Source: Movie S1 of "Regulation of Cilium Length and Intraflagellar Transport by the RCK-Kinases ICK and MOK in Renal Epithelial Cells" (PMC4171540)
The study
The authors use mouse renal inner medullary collecting duct cells (IMCD-3) to ask whether the kinases ICK and MOK have a role in primary cilium length and in IFT, the microtubule-based transport system of cilia. They change kinase levels, measure cilia and image fluorescently tagged IFT proteins in living cells.

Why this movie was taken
It is one of five example movies, each of a different tagged IFT-related protein, made to set up live imaging. It shows a cilium of an IMCD-3 cell from a clonal line stably expressing mCit-KIF3B, the kinesin-II subunit KIF3B fused to the fluorescent protein mCitrine. Kinesin-II is known as an IFT motor. The single grey channel shows mCit-KIF3B; brighter means more tagged protein. Spinning-disc microscopy, 100x objective. The printed clock runs from 0.000 to 36.024 s over 115 frames, about 0.32 s apart. Scale bar 1 µm. The ends of the cilium are not labelled, and the caption mentions no kinase knockdown or drug.

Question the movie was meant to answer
Where is tagged KIF3B in the cilium, and does its distribution change over time; if there is movement, in which directions and how fast?

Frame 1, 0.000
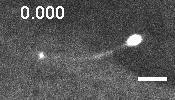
A primary cilium of a kidney collecting duct cell carries its kinesin-II as two end pools joined by a sparse population along the shaft. The cilium is a membrane-covered microtubule axoneme growing from a basal body, and it cannot make its own protein. Heterotrimeric kinesin-II (KIF3A, KIF3B and KAP3) is known to haul IFT trains and cargo to the tip, where microtubule plus ends lie, while dynein-2 drives trains back. How kinesin-II itself returns differs between organisms: as dynein cargo in worms, largely by diffusion in *Chlamydomonas*.

In this frame, mCit-KIF3B forms a large, saturated pool at one end, a small compact spot at the other, and a faint, uneven, gently curved line between them, spanning roughly 3.3 µm. The shaft signal is stronger on the side toward the large pool, and barely above the cytoplasmic haze near the small spot. That fits few motors in transit at any instant, though part of the shaft could lie out of focus.

The large pool could be motor waiting at the base or motor accumulated at the tip; brightness alone cannot decide. One frame shows no movement, so the movie must now test whether motors travel between the pools, in which directions, and how fast.

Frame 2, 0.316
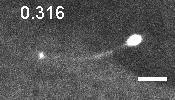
Kinesin-II keeps the same distribution over this third of a second: the large pool, the small spot at the opposite end and the sparse shaft population all hold their places and relative brightness. The cilium itself does not visibly bend or drift, so any later displacement of mCit-KIF3B along the shaft should be easier to read as movement within the cilium.

No train can be followed yet. Reported averages for mammalian IFT run from about 0.14–0.22 µm/s in mouse olfactory cilia (PMC4284812) to roughly 0.5 µm/s (PMC7652414), so a train would advance only about 0.05–0.15 µm between these frames. Neighbouring frames also share much of their signal and even their noise, as if each blended about 2 s, so a real step would look smaller still. Stable pools therefore do not mean idle motors: individual molecules could be exchanging in balance, and saturation would hide modest gains or losses in the large pool. Which end is the base remains open.

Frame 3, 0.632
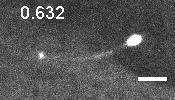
Kinesin-II still shows no net redistribution that can be trusted. Both end pools and the cilium's curve hold their places over the first 0.63 s.

The brighter stretch of shaft on the large-pool side also stays put, its edge still stopping short of that pool, and a very faint streak beside the small spot has not shifted either. This says little about transport. A train at speeds reported for other mammalian cilia would have gone only about 0.1–0.3 µm since the start, and these frames overlap in the signal they carry, so such a step would be largely smeared out. The brighter stretch could be one slow or paused group, many motors passing through in balance, or simply the part of the axoneme in best focus. Neither direction nor speed can be read yet.

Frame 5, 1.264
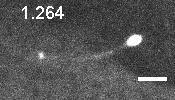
Kinesin-II remains in nearly the same arrangement, with no group of motors that can be followed along the cilium. Both end pools and the ciliary curve hold their places. The brighter stretch of shaft is becoming fainter and more even, while faint mCit-KIF3B now links it more continuously to the large pool. The gap I described there is therefore probably thinly occupied axoneme rather than a real break in the motor population.

This smoothing is small but has gone the same way in each frame since the start: signal rises slightly next to the pool and falls about 1 µm away from it. A few motors entering or shifting along the shaft could produce it, and so could a slight change of focus; because neighbouring frames share signal, the steady trend counts as little more than one observation. I would not yet call it transport. Direction, speed and the identity of the base remain open.

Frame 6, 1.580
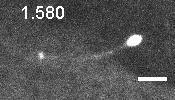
Kinesin-II shows a first slight drift in its distribution along the shaft, while the small end spot suggests motors held in place. Since the start, mCit-KIF3B has risen by roughly a quarter on the shaft next to the large pool and fallen by about a fifth 1 µm from it. The change is near the noise and has no moving front, so direction and speed remain unreadable, but it no longer looks like random grain.

The small spot is only about 0.2–0.3 µm across, close to the resolution limit, and over 1.58 s it has neither spread nor left its place, though it has dimmed by several per cent, somewhat more than the surrounding haze. Kinesin-II that has left its train diffuses at about 1.7 µm²/s in *Chlamydomonas* flagella (PMC5662288), fast enough to scatter by around 1 µm within one frame interval, so a free cluster should have dispersed. Binding to a structure at that end, or steady replacement of departing motors, could maintain it, and either could occur at a base or a tip.

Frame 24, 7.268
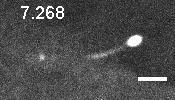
Kinesin-II fills the shaft beside the large pool from the pool outward, the first sign of directed movement. From about 2.5 s mCit-KIF3B brightens next to the pool, roughly tripling by 4.4 s, while the shaft about 1 µm away dims to half or less. Then the near part fades as brightness peaks successively farther out, near 0.75 µm at 6.3 s and 0.95 µm at 7.0 s, leaving a continuous band about 1.3 µm long. The sequence corresponds to roughly 0.1–0.2 µm/s away from the large pool, close to the 0.22 µm/s anterograde average in mouse olfactory cilia (PMC4284812).

The likeliest reading is a group of motors leaving the large pool, whose saturation would hide the loss; if kinesin-driven, that pool is the base. Opposite changes in shaft stretches only 0.4 µm apart are hard to get from a rigid tilt, but local bending or refocusing could contribute, and it is one broad front, not a sharp train.

Meanwhile the small spot lost about 30% of its peak and shifted by about 0.06 µm, and the axoneme reaching it became fainter. Bleaching, seen as a roughly 15% loss of cytoplasmic haze, explains only part of that dimming.

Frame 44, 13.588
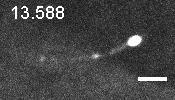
Kinesin-II condenses from an even band into a local cluster on the shaft, and the way it does so has a direction. From about 8 to 13 s the band's edge nearest the large pool withdraws from roughly 1.0 to 1.3 µm from that pool, about 0.05 µm/s, while its far edge stays near 1.6 µm. The mCit-KIF3B focus left behind is about 0.3 µm across, lies roughly 1.4 µm from the pool, and is brightest near 11.4 s, about twice the band's brightness. Motors therefore probably moved away from the large pool and piled up at a place where they pause or are tethered; a locally tilting or refocusing cilium could also concentrate signal there.

Behind the focus, signal falls close to background for about 0.3 µm. A second faint line has meanwhile grown beside the pool, reaching about 1.0 µm from it by 12–13 s without joining the focus. This repeats the earlier filling from the pool side, though it brightens along its length almost at once and gives no speed.

The small spot has fallen to under half its starting peak, more than bleaching of the haze accounts for, and has shifted sideways by about 0.1 µm, so loss of focus or of motors could add to it.

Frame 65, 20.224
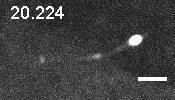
Kinesin-II still gathers at the same place on the shaft, but less tightly. The focus has become a dimmer streak with a faint tail toward the small spot, about 0.5 µm long in all. Its peak has stayed 1.4–1.45 µm from the large pool since about 11.4 s, wandering by less than 0.05 µm in 9 s, during which even a slow train at 0.05 µm/s would have gone 0.4 µm. This strengthens the case for a local hold-up, with motors either retained there or exchanging in place. The lengthening could reflect some motors leaving toward the small spot, but a reduced local tilt would also spread the signal.

On the pool side, the second line of mCit-KIF3B shortened back toward the large pool by about 16 s without reaching the focus. A weaker streak then appeared about 0.8 µm from the pool at 18–19 s, and its brightness is shifting nearer the pool. That may be motors returning, but it is faint, and fading or refocusing would look similar. The stretch just behind the focus stays nearly empty.

The small spot persists and is slightly clearer than at 13.588 relative to the haze, so bleaching alone does not explain its earlier dimming. The base remains unresolved.

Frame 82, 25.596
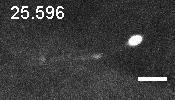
Kinesin-II has become scarce on the shaft beside the large pool while spreading beyond the mid-shaft focus. The weak streak on the pool side continued toward the pool, peaking about 0.55 µm from it near 20.9 s and 0.45 µm near 21.5 s, then vanished; with its start near 0.85 µm at about 18 s, that is roughly 0.1 µm/s inward, near the 0.14 µm/s retrograde average in mouse olfactory cilia (PMC4284812). It is the only candidate here for motors moving toward the large pool, and its faintness keeps confidence low. By 23.4 s about 0.9 µm of axoneme there is close to background.

On the other side of the focus, mCit-KIF3B now extends to about 2.0 µm from the large pool, where there was almost none at 20.224. Motors probably leak onward from the focus without replacement from the pool side, although a slight tilt or focus change could produce the same exchange. A line continuing toward the small spot is barely above the noise, and the spot itself is dimmer and more diffuse.

The focus is fainter but still about 1.4 µm from the large pool. Its persistence there favours a fixed site of retention or exchange, perhaps at the cilium's bend, over a travelling train. The base remains unresolved.

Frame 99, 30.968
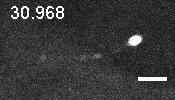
Kinesin-II still gathers at the same mid-shaft site, while the motors on either side have been rearranged again. The focus is dimmer but remains about 1.4 µm from the large pool. The spread beyond it has separated into a weaker second patch of mCit-KIF3B, brightest at about 28–29 s and now roughly 0.5 µm beyond the focus toward the small spot. The rest of the line has faded almost to background, and the small spot is very faint after a brief clearing near 28.8 s.

The second patch has moved by no more than about 0.05 µm since 28 s, so it is slow or paused, and still could be a group that left the focus earlier.

A short, faint tail of motors beside the large pool, present from about 26.5 s, shows that the depletion there was at least partly reversible. Motors may have re-entered from the pool, but the tail does not lengthen toward the focus, and slight tilt or refocusing fits too. Bleaching contributes to the overall dimming, since the cytoplasmic haze has lost about 40% of its starting brightness.

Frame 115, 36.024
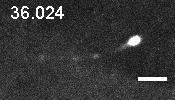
Kinesin-II re-enters the shaft beside the large pool while a group beyond the mid-shaft focus creeps the same way, toward the small spot. From about 34.1 to 36.0 s the mCit-KIF3B tail at the pool lengthens, its end advancing by 0.2–0.3 µm, or about 0.1–0.15 µm/s, within the range reported for mammalian IFT. A tail that only brightened in place would also seem to lengthen, and the movie stops before it can be followed, so this gives only a provisional speed. Its outward direction agrees with the stronger filling of the shaft at 2.5–7 s and favours motors leaving the pool. If that is kinesin-driven travel, the large pool is probably the base; returning motors leaving a tip would look similar.

The mid-shaft focus remains about 1.4 µm from the pool, supporting local retention or exchange. The second patch has gone from about 0.5 to 0.7 µm beyond it since 30.968, an average near 0.05 µm/s. It faded into a streak and then condensed on the way, so it may be motors released slowly from the focus or a new cluster.

The small spot persists with little change, so this end is not simply bleaching away. The ends remain unassigned.

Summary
Kinesin-II is known to carry IFT trains along the axoneme toward the ciliary tip. In this cilium, mCit-KIF3B forms a large, persistent pool at one end, a much smaller one at the other and a sparse, changing population between them.

The first 1.6 s look almost steady, but each frame blends about 2 s of signal, so that is weak evidence of rest. From about 2.5 to 7 s motors filled the shaft from the large pool outward, forming a band. Between 8 and 13 s the band withdrew from that pool and condensed into a focus about 1.4 µm away, where motors were probably held or exchanging until the end. A second filling from the pool at 12–15 s fell short of the focus. The pool-side shaft was nearly empty by 23.4–25.6 s, while signal spread beyond the focus and became a second patch, which crept onward at 31–36 s. A tail grew from the large pool at 34.1–36.0 s.

The small pool dimmed to half its peak by about 11–12 s and kept fading slowly. Bleaching, a loss of about 40% of the haze, explains part of this. Tilt and focus may also contribute to the shaft changes.

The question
The movie answers this partly. Location is clear: tagged KIF3B concentrates strongly at one end, weakly at the other and sparsely along the shaft (0.000). Its distribution changes (compare 1.264, 7.268, 13.588, 25.596 and 36.024).

Movement is mostly away from the large pool: the filling at 2.5–7 s, at roughly 0.1–0.2 µm/s, the band's withdrawal and the second patch, both near 0.05 µm/s, and the late tail, at about 0.1–0.15 µm/s. One weak streak at 18–21.5 s went the other way at about 0.1 µm/s, with low confidence. For comparison, IFT in mouse olfactory cilia averages 0.22 µm/s outward and 0.14 µm/s back (PMC4284812), and IFT20-GFP trains in another movie of this paper run at about 0.05–0.13 µm/s. No group was followed from end to end. The large pool is probably the base, but this remains unproven.

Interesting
1. The mid-shaft focus stays within about 0.05 µm of one place from 11.4 to 36.0 s, while motors seem to arrive from the large-pool side and leave beyond it. It could mark a site where motors pause or exchange, perhaps at the bend. Confidence is high that it persists, low on its cause. An axoneme marker and three-dimensional imaging would test for tilt; bleaching the focus alone would separate retention from exchange.

2. The small pool loses half its peak within about 12 s, more than the haze does, then is slightly clearer against the haze at 17–19 s. Motors there could be released and replaced, as expected if a tip pool turns over. Confidence is low, because this end also shifts sideways by about 0.15 µm and back and may leave focus. A second-colour membrane marker would control for focus, and bleaching this pool would measure replacement.

3. That end shifts about three times as far as the large pool, as a free tip might relative to an anchored base. Confidence is low to moderate, since a tethered tip or moving cell could mislead. A centriole marker would identify the base and give the outward movements a name, anterograde or retrograde.

